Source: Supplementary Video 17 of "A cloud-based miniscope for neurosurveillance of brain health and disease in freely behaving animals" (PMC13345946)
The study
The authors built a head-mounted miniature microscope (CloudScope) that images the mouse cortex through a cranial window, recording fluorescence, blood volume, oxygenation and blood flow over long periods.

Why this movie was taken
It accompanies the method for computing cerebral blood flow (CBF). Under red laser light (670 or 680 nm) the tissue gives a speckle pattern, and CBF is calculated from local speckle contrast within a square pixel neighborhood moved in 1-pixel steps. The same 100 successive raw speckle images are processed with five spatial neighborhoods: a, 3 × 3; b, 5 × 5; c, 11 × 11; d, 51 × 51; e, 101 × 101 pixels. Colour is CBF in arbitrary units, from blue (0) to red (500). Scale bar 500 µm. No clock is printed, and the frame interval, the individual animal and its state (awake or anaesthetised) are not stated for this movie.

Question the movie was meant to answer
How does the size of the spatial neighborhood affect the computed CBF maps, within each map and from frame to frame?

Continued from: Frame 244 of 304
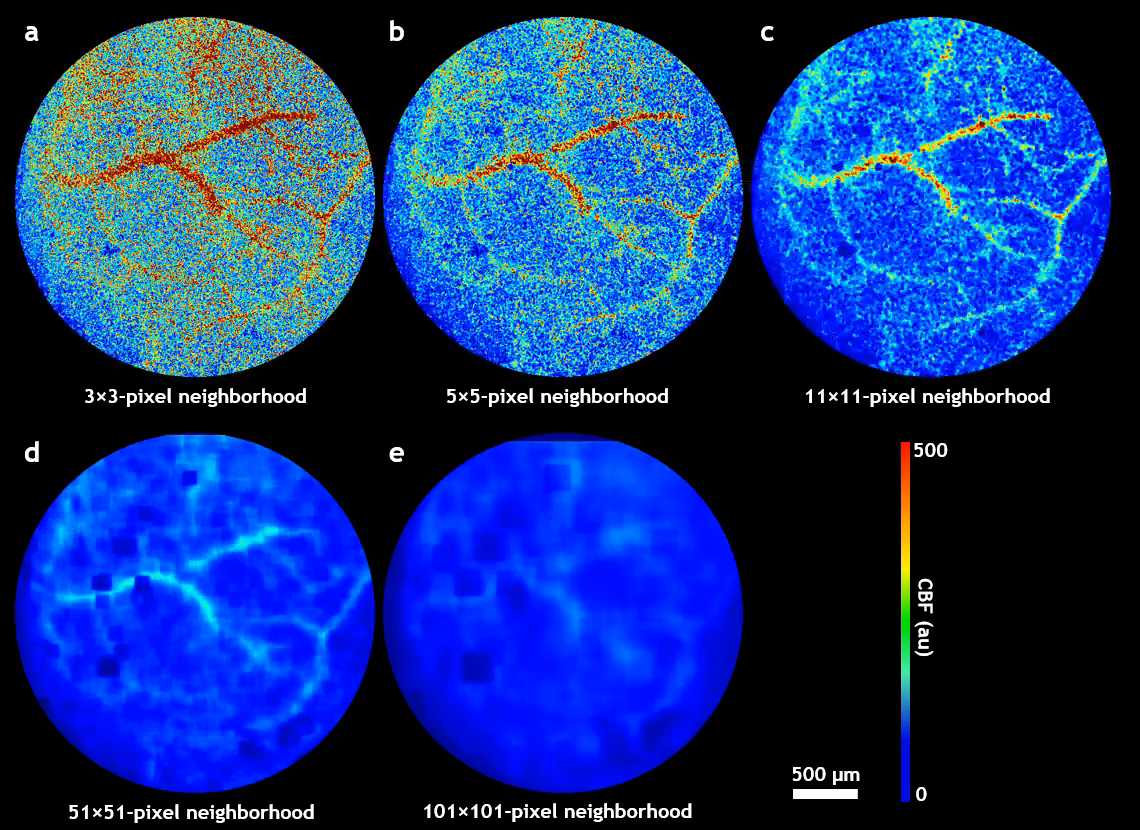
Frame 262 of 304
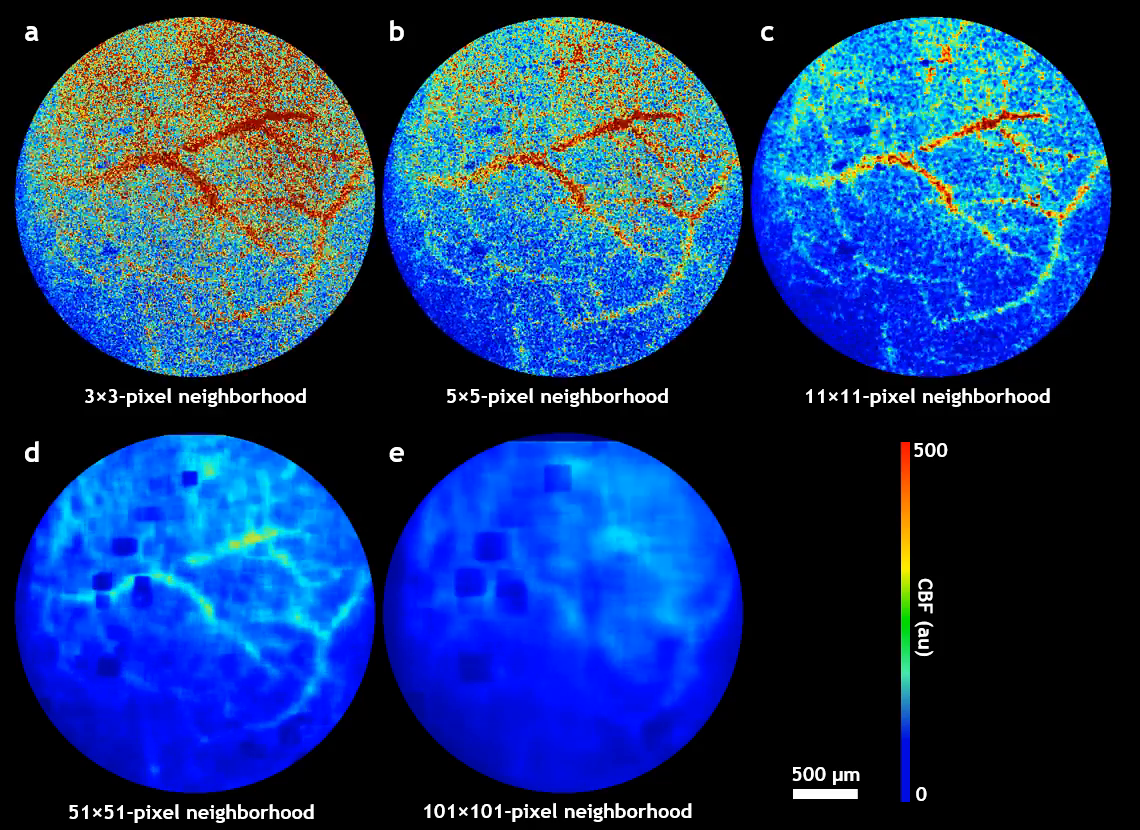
The cortex enters its steadiest stretch so far: over five successive raw images from frame 247 the flow index stays within a few percent of its usual level, apart from a small rise of the lower cortex near frame 250. It then climbs in the last step across the upper tissue and the curved artery's side, while the lower-left cortex ends low. The swings are therefore intermittent. Quiet spells between movements would give this, although a pulse sampled repeatedly at a similar phase could as well. This last raised zone slopes across the window, so row-by-row exposure alone would not produce it; uneven movement or a denser vascular bed on that side probably adds to the event.

The distal lower fork is continuous toward the curved artery and is clear even at 51 × 51, so its broken appearance in the last note was not a stoppage. The short branches beside the upper fork also strengthen. The artery's lower arc stays traceable through quiet lower parenchyma, so its signal does not depend simply on the surrounding tissue's rise.

At 101 × 101 the upper-left squares sharpen against raised tissue while the lower-left square fades, again fitting static scatterers.

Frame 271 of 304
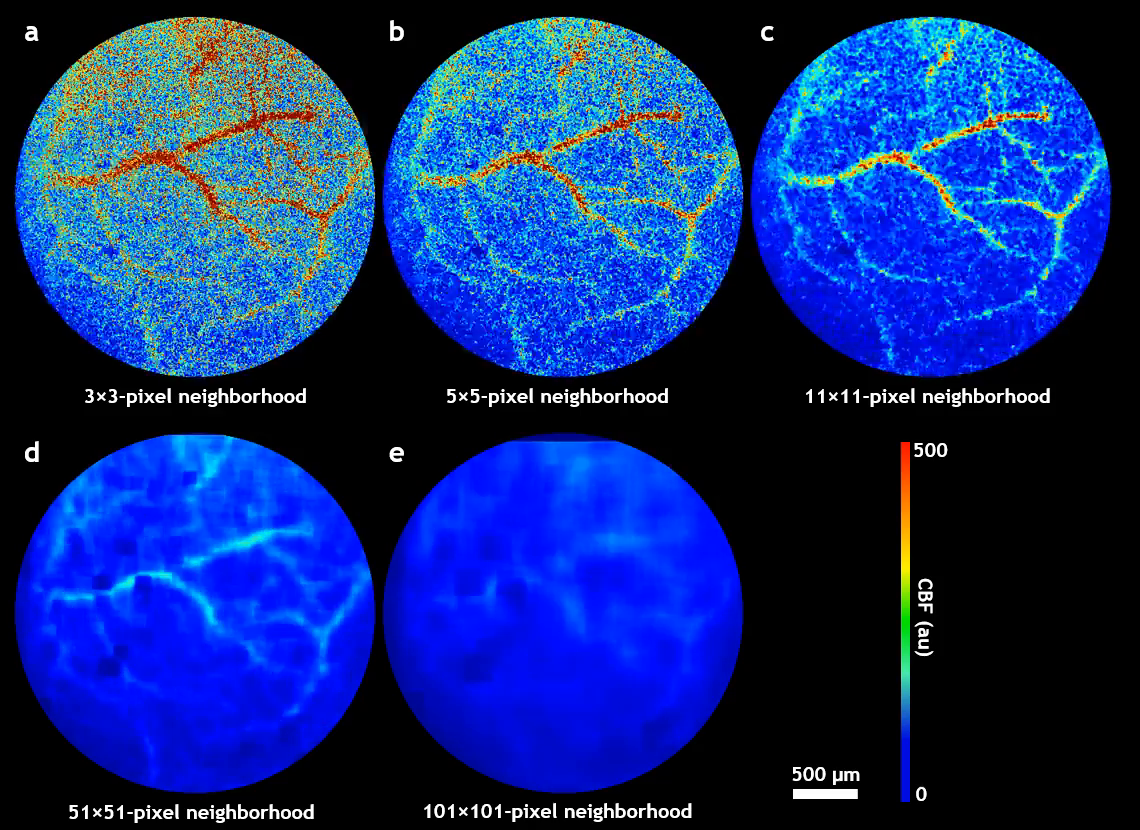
The cortex holds its raised upper signal through another raw image while central tissue on the curved artery's side quietens, then returns to a quiet state in two drops. The first mainly removes the upper peak, while the lower-left parenchyma recovers by about a quarter; the second quietens central and lower tissue but leaves the upper tissue unchanged. Opposite changes this brief, largely shared by both sides at each level, suggest a pulse or movement sampled at different rows rather than blood shifting between regions.

As parenchymal signal drops, pial branches above the upper fork, along the left rim and from the trunk into lower cortex become sharp at 11 × 11. Several remain traceable at 51 × 51, so how many vessels survive this neighborhood depends on how quiet the tissue is. The curved artery's lower arc persists at 11 × 11 but nearly vanishes at 51 × 51, so that loss probably reflects averaging with low tissue rather than stopped flow.

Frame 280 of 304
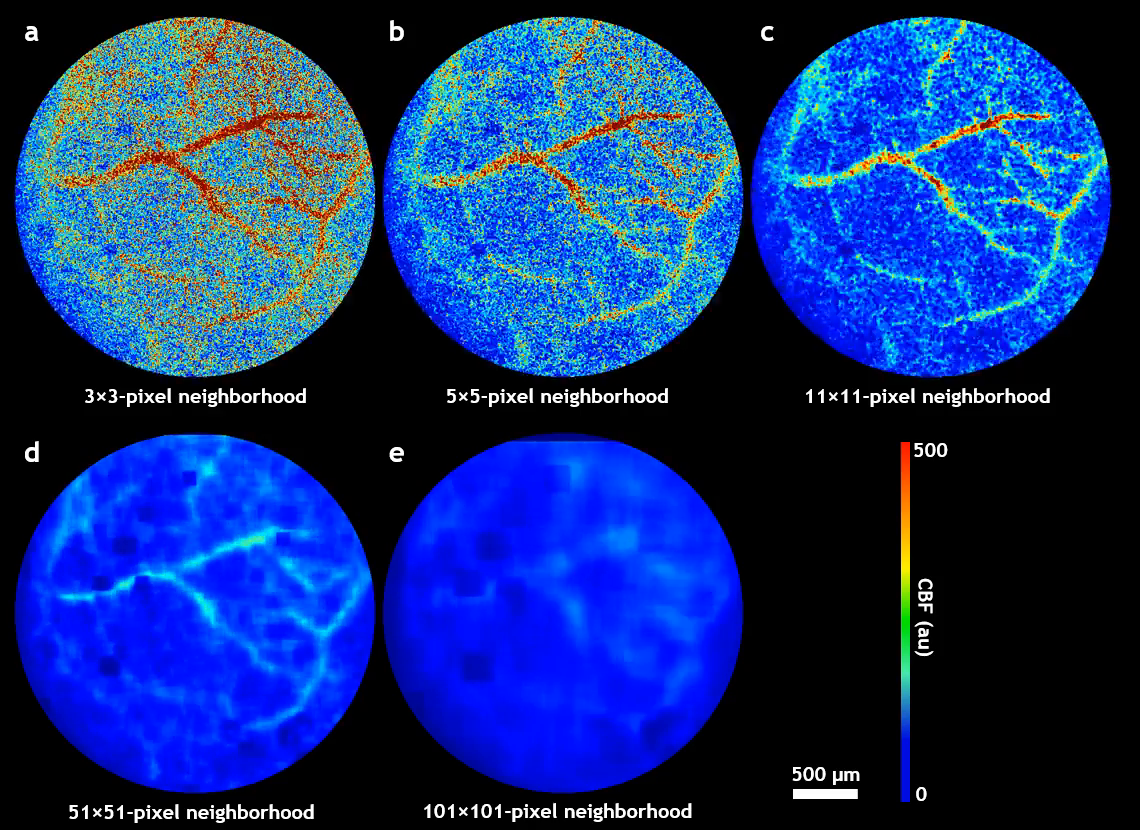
The cortex completes another brief flow-index swing from a low baseline: the lower cortex rises by about 30%, falls back while the top vessel strengthens, then rises again by about a quarter on both sides in the last step as the top vessel's brightest stretch dims. Central tissue on the curved artery's side gains less and the upper tissue hardly changes. Compression coarsens the finest maps during the quiet phase.

The lower arc of the curved artery strengthens with the lower cortex and is clear at 51 × 51 with the distal lower fork; the short branches beside the upper fork strengthen most at 11 × 11, partly because their grain is no longer smoothed. The trunk does not gain. A red cell surge limited to these vessels is possible, but the change again follows level in the window, as a pulse or movement sampled by image rows would.

The upper fork now nearly joins the trunk at 51 × 51, while a square patch appears near its tip and another on the trunk fades. Patch contrast usually follows surrounding flow, but not for every patch, so local speckle intensity probably varies too.

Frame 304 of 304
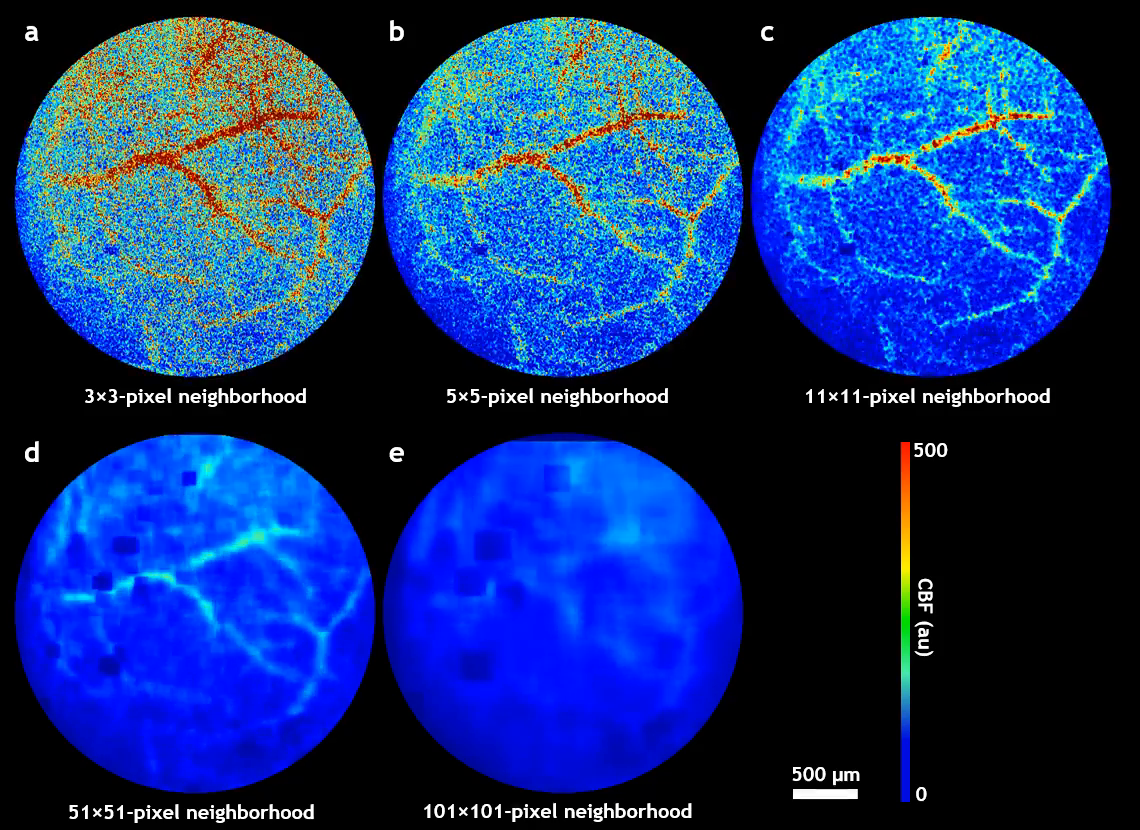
The cortex passes through a broad, strong flow-index peak at frame 283 and a weaker one near frame 295, and ends with a modest upper rise over quiet lower parenchyma. The first peak lifts every region, most of all the upper tissue; the second stays mainly in the upper tissue and the curved artery's side. A pulse and slight brain movement both remain possible. The pial tree keeps the same layout to the end, with no sign of lasting occlusion, rerouting or sustained hyperemia.

In the final state, the branch descending from the trunk sharpens at 11 × 11, while small branches beside the upper fork weaken. The curved artery's lower arc persists there but nearly disappears at 51 × 51, probably through spatial averaging. The upper fork again seems detached at 51 × 51, but a narrow notch at its root is present in the finer maps as well, so averaging only widens it.

The calculation thus shapes the apparent circulation: 3 × 3 inflates and grains parenchymal flow, 11 × 11 best preserves fine vessels here, and 101 × 101 keeps regional swings but largely loses the tree. Over the whole sequence a typical point fluctuates by about 47% at 3 × 3, 30% at 11 × 11 and 15% at 101 × 101, while the whole-window average fluctuates by 10 to 12% in every map. No neighborhood removes those swings.

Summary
Pial vessels supply and drain the mouse cortex through penetrating vessels and capillaries. Moving red cells blur laser speckle, so faster or denser traffic lowers contrast and raises the flow index. The movie holds each of 100 raw images for three or four frames, with no clock, so times are frame numbers.

From frame 1 the cortex is perfused through a forked trunk, a curved vessel and finer branches over lower-reading parenchyma. Tracer arrival in what appears to be the same window (Supplementary Video 4) makes the curved vessel an artery and the trunk a vein. The index swings repeatedly: the strongest peaks are at frames 189, 165 and 283, and the quietest states at 241, 198, 111 and 89–94. Upper, central and lower tissue can each lead: the upper at 159, the lower at 129 and 208. Lower-left cortex reads lowest but does rise. Fine branches generally sharpen as tissue quietens, though some strengthen at peaks.

Cardiac pulsation, slight brain movement or both could drive these swings. By frame 304 the vascular layout is unchanged, with no sign of lasting occlusion, rerouting or sustained hyperemia.

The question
Within each map the answer is clear. At frames 1, 180 and 304, 3 × 3 inflates and grains parenchymal flow, 5 × 5 reduces this, and 11 × 11 best separates fine branches. The average index at 3 × 3 is roughly 2.5 times that at 51 × 51. At 51 × 51 vessels widen and lose signal; at 101 × 101 the tree is largely lost, and low spots become large squares.

From frame to frame, larger neighborhoods suppress noise at each point: typical fluctuation falls from about 47% at 3 × 3 to 30% at 11 × 11, 18% at 51 × 51 and 15% at 101 × 101. The whole-window swing stays at 10 to 12% in every map, so it is in the raw speckle. These values come from the displayed maps, where compression and clipping limit the finest ones. Without a frame interval or flow reference, pulsation and movement cannot be fully separated.

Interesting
First, the swings follow image rows. Tissue on the two sides of one level rises together (correlation 0.93 to 0.96), while upper and lower tissue are nearly independent (0.2 to 0.35), as at 159 and 238. Sequential row exposure of brief whole-window events is the likely reason, with moderate to high confidence; exceptions such as 244 and 262 show a smaller regional effect. Global-shutter recording with ECG, respiration and head motion would test this.

Second, the artery and its branches swing more than the veins (about 11% against 7%), and a small difference remains after allowing for location and vessel prominence. This hints at pulsation, but most vessels swing proportionally less than tissue, which favors movement blur. Confidence in either is low. Cardiac-gated averaging would help.

Third, a small spot in the lower-left cortex stays low, clearest at frames 1, 114 and 304, and squares enclose it at larger neighborhoods. It barely follows the swings around it. A static scatterer is most likely, with moderate to high confidence; a poorly perfused microregion is less likely. Refocusing or moving the microscope relative to the window could distinguish debris from tissue.

